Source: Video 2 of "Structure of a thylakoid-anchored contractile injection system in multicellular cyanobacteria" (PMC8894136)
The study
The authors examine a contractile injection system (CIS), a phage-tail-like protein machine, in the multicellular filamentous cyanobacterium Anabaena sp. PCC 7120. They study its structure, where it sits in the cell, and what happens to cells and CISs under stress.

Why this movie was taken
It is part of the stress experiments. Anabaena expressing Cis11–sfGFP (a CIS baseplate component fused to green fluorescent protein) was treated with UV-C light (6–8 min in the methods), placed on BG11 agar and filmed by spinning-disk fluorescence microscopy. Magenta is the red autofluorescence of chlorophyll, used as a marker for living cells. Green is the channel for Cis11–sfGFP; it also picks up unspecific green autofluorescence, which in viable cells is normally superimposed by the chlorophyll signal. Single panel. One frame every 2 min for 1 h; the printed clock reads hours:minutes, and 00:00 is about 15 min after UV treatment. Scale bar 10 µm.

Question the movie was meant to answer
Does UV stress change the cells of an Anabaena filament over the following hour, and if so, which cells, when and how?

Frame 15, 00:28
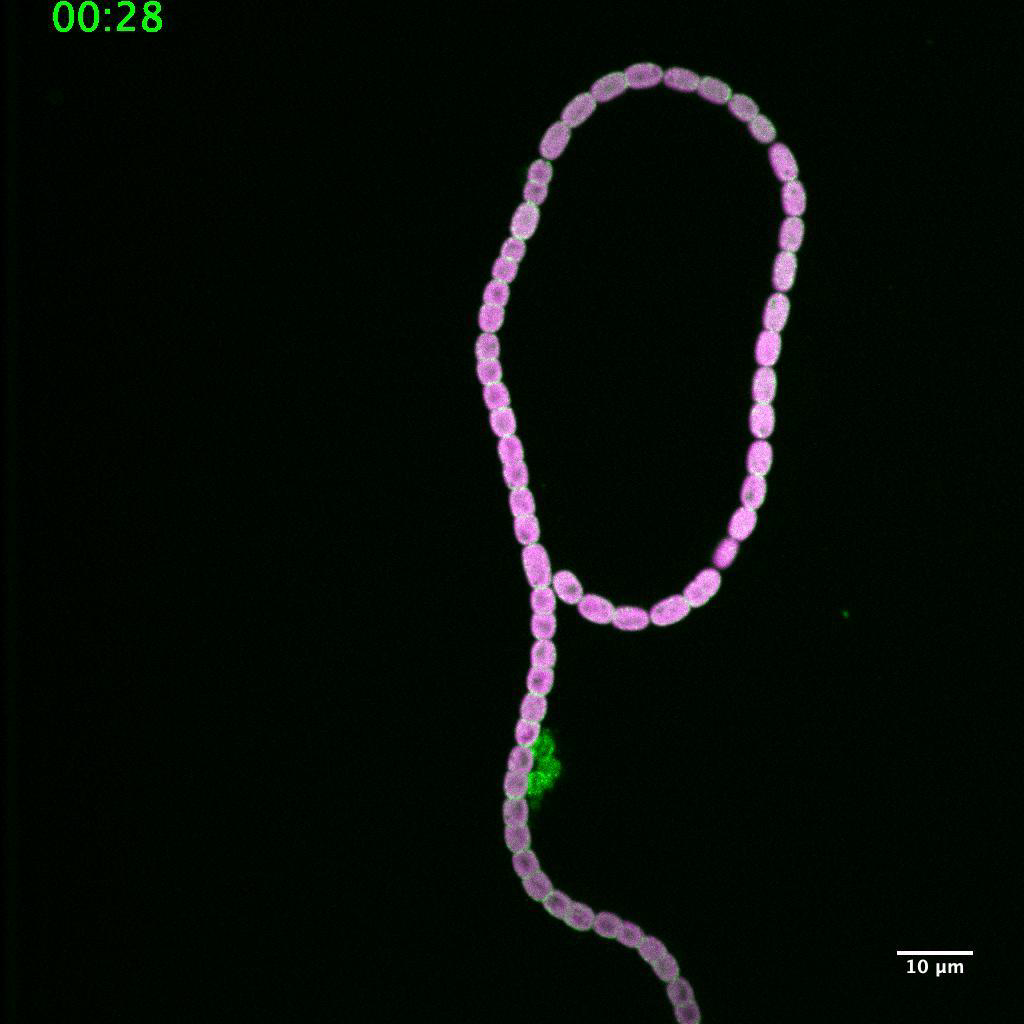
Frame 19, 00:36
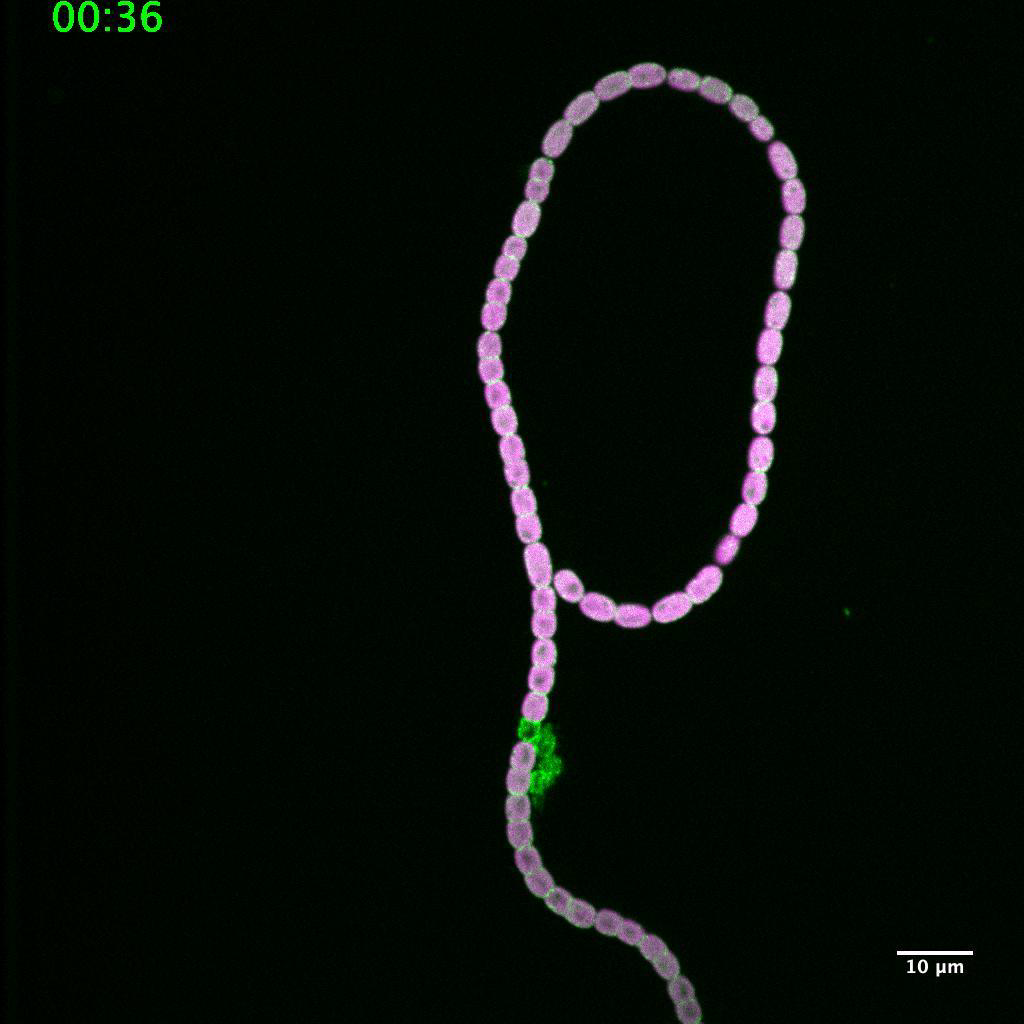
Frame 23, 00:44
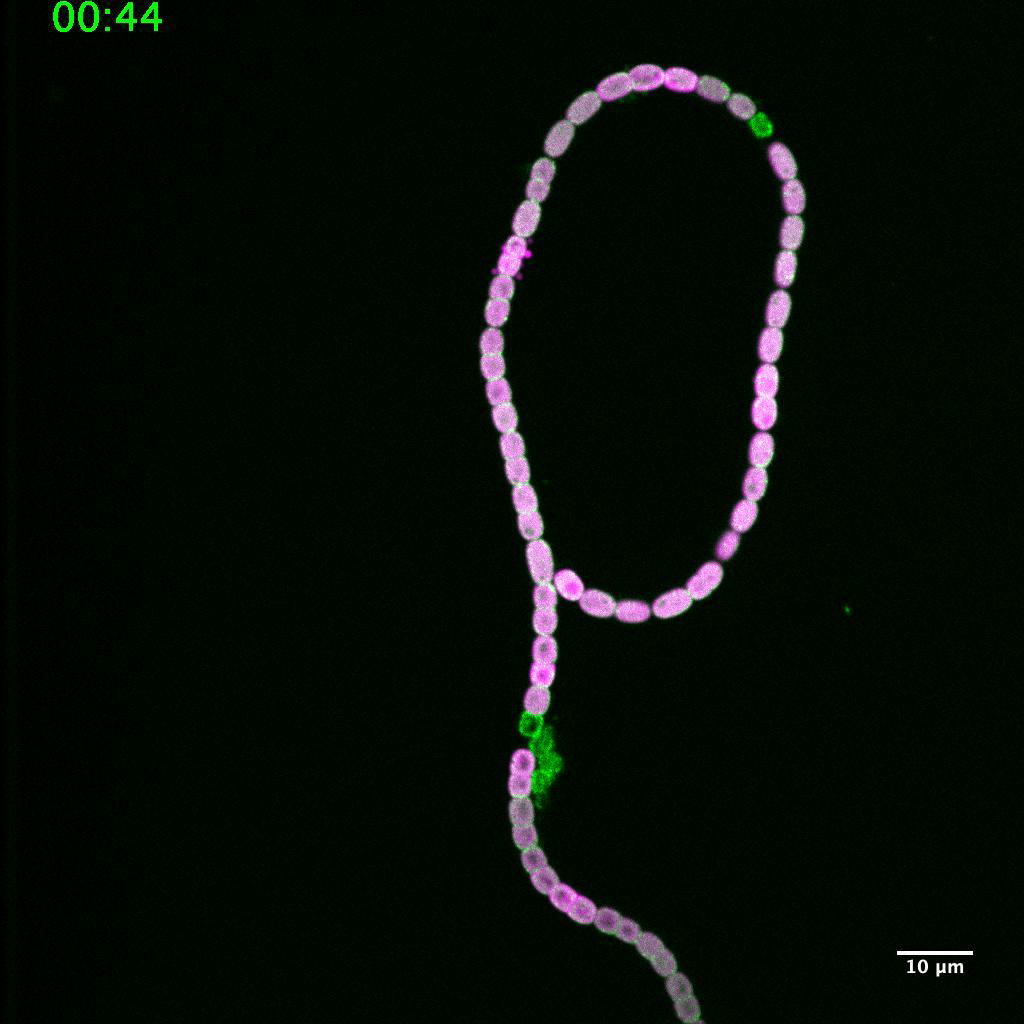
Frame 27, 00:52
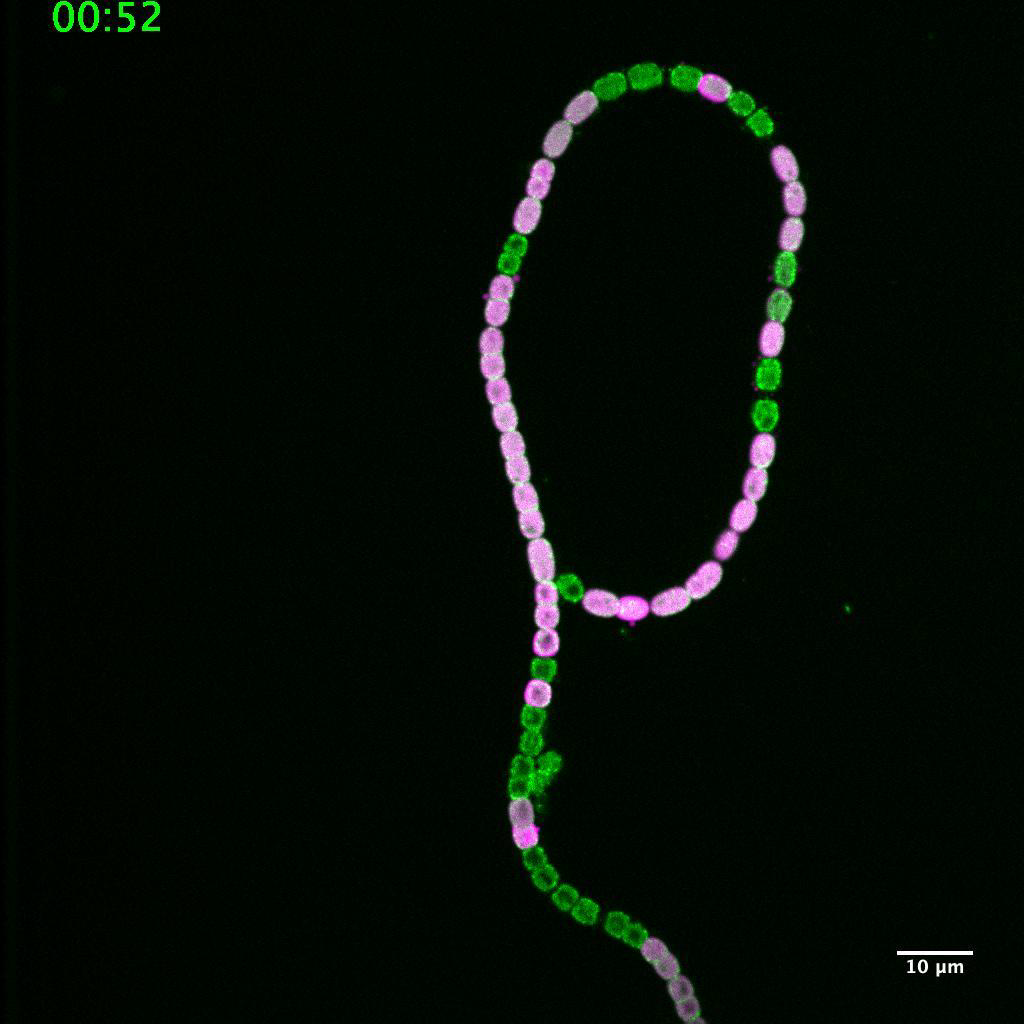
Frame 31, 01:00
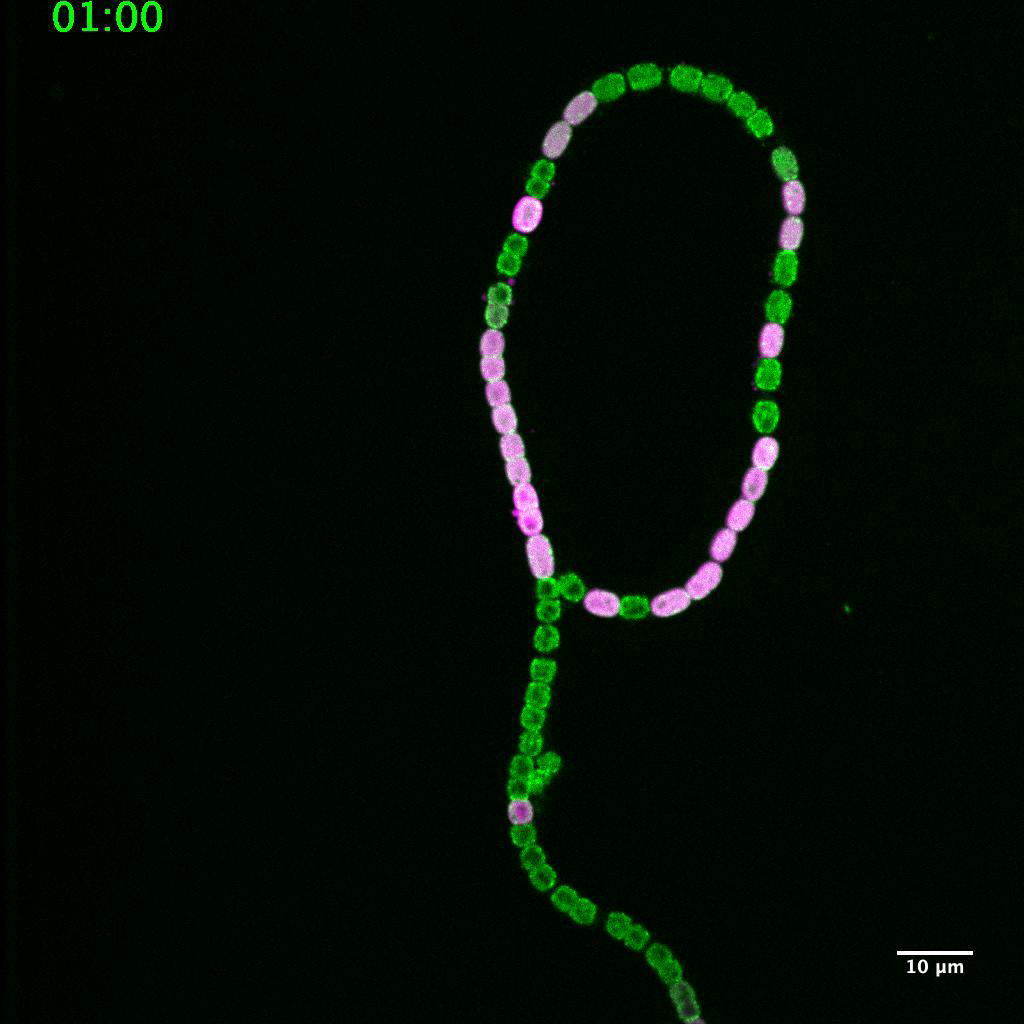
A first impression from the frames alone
Cells push out red-fluorescent, GFP-poor blebs before they lose their own pigment signal. Seen: small round protrusions with chlorophyll-channel signal and little GFP-channel signal appear at the sides of cells that are still bright, and those cells usually become ghosts in the next few minutes. Inference: turgor drives pigment-bearing contents or membrane through a local breach in the wall while most of the cell is still intact. The lack of GFP-channel signal implies sorting: Cis11–sfGFP or the autofluorescent material stays behind, as would fit anchoring to retained thylakoids, while red material such as soluble phycobiliprotein or pinched-off membrane is expelled. The background does not describe blebbing as a step to ghost formation.

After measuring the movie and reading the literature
Dying cyanobacterial cells bleb red pigment before emptying
In one UV-treated Anabaena filament, about half of the cells that lost their red pigment signal (at most 18 of 33) first showed red, green-poor blebs at their edge, usually two to four minutes earlier, while the green signal stayed behind in the emptied cell.

In this UV-treated Anabaena filament, cells that become 'ghosts' do not simply fade. Their red signal brightens, usually moves to the cell edge, in about half of them bulges out as round blebs, and then vanishes, leaving a green body. What drives this, which pigment moves and which membrane bounds the blebs are untested: there is no membrane dye, spectrum or untagged control, and all counts come from one movie.

The blebs are real. They are visible at every place the first reader listed. No new red object appeared outside the filament in frames 2-19; 33 did in frames 20-31. Of 55 tracked cells 33 became ghosts; at most 18 had red signal outside them above anything in the first 18 frames during their last three frames, and 15 did not. The level was reached in only 4 of 701 earlier cell-frames, beside a dead neighbour's vesicle. Three conversions near the clump also show no bleb. Sampling every 2 min in a single focal plane could hide some, but blebbing is not shown to be an obligatory step.

The blebs are poor in green. Of the 33 objects, 28 have a green-to-red ratio below 0.40, the 1st percentile of equally dim pixels before the events; 5 do not. Brightened host cells still have about 0.56-0.59. One vesicle was followed for 14 min after its parent ghosted, with two dips in red.

Core red rose at least 10% in 28 of 33 ghosting cells. In 14 unsaturated cells rim red rose about 1.5-fold while green did not change, and the rim/core ratio was raised in 12 of 14 by the last frame. A red halo around a green-white body is visible. Against a simple chain, cells 50 and 51 blebbed without a rim shift, and unsaturated cells without blebs had the larger shifts.

The likeliest reading is that soluble pigment leaves the thylakoids, crosses a leaking cytoplasmic membrane and collects beneath an outer membrane that sometimes balloons. That fits finished ghosts, which lack outer membrane and wall but keep thylakoids with anchored CISs. The reader's 'sorting' is supported as a colour difference; a local breach in an otherwise intact cell remains a live rival. The retained green cannot be assigned to Cis11-sfGFP.

The paper prints these blebs in Extended Data Fig. 7d without describing them in the caption or passages read. Video 4 is too coarse to test them. Outer membrane vesicles before cyanobacterial lysis are known from fixed cells; what is left is their live timing and colour sorting here.

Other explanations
1. The reader's version: cytoplasm with its inner membrane herniates through a local breach while the cell is otherwise intact. For: blebs are local and round, the cell is still bright, and cells 50 and 51 blebbed without a rim shift. Against: often several blebs on both sides of a cell and a rim-wide shift in 12 of 14 unsaturated cells. About 27%.
2. Blebs are pinched-off thylakoid (chlorophyll-bearing) membrane. For: red and long-lived. Against: thylakoid-bound CIS and green signal should then follow, yet G/R is about 0.2; ghosts keep their thylakoids. About 10%.
3. Artefact: pre-existing particles, drift, channel misregistration, sequential exposure or display clipping. Against: no such objects in frames 2-19, red-green shift at most 0.3 px, vesicles green-poor over several frames, matched-brightness control. Under 3%.
4. CIS firing causes the blebs. Not testable: ghosts form in the CIS- mutant too (a check and the paper), but blebs there cannot be scored.
Whether the missing green is Cis11-sfGFP or autofluorescence cannot be told.

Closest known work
Nearest: PMC9039742 (opened, keyword passages): mannitol lyses Microcystis; electron microscopy shows widened periplasm, outer membrane vesicles, loss of the outer membrane, then release of contents. Similar order to that proposed; differs in trigger, species, fixed samples. Left as new: live timing within single UV-treated Anabaena cells and the red/green sorting.
PMC8894136 (source; opened): same blebs printed in Extended Data Fig. 7d, not described or measured in the passages read.
PMC5826386 (opened): UV increases outer membrane vesicles in filamentous Cylindrospermopsis before lysis; about 20-320 nm, TEM of fixed cells.
PMC4834629 (opened): explosive lysis in Pseudomonas makes vesicles from shattered membrane; blebbing was not the route there.
PMC8289217 (opened): phage-infected E. coli make vesicles by blebbing and by explosive lysis; no pigment, no thylakoids.
PMC4021604 (opened): engineered Synechocystis lysis releases soluble phycocyanin; bulk measure, no blebs.

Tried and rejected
Pre-existing particles (rejected). Small-volume or blur explanation of the green deficit (rejected by matched-brightness pixels, a check, and flashing hosts). Half-maximum green sums for the two frame-20 blebs gave G/R 0.37 and 0.67, against the deficit; discarded because the region merges with the cell; their peaks give 0.09 and 0.12. A first vesicle time course that included cell pixels was replaced by peak tracking. The a check bleb set used a G/R cut of 0.45, which favours the deficit; the uncut figures are now given. Peaks in frames 2-15 at G/R 0.38 or more are intact dim tail cells the mask missed. The clump with free cells (label 1) was excluded from tracking. 'Rim shift precedes blebs' and 'sealed vesicle' were dropped as unproven. Video 4 could not be used for blebs.

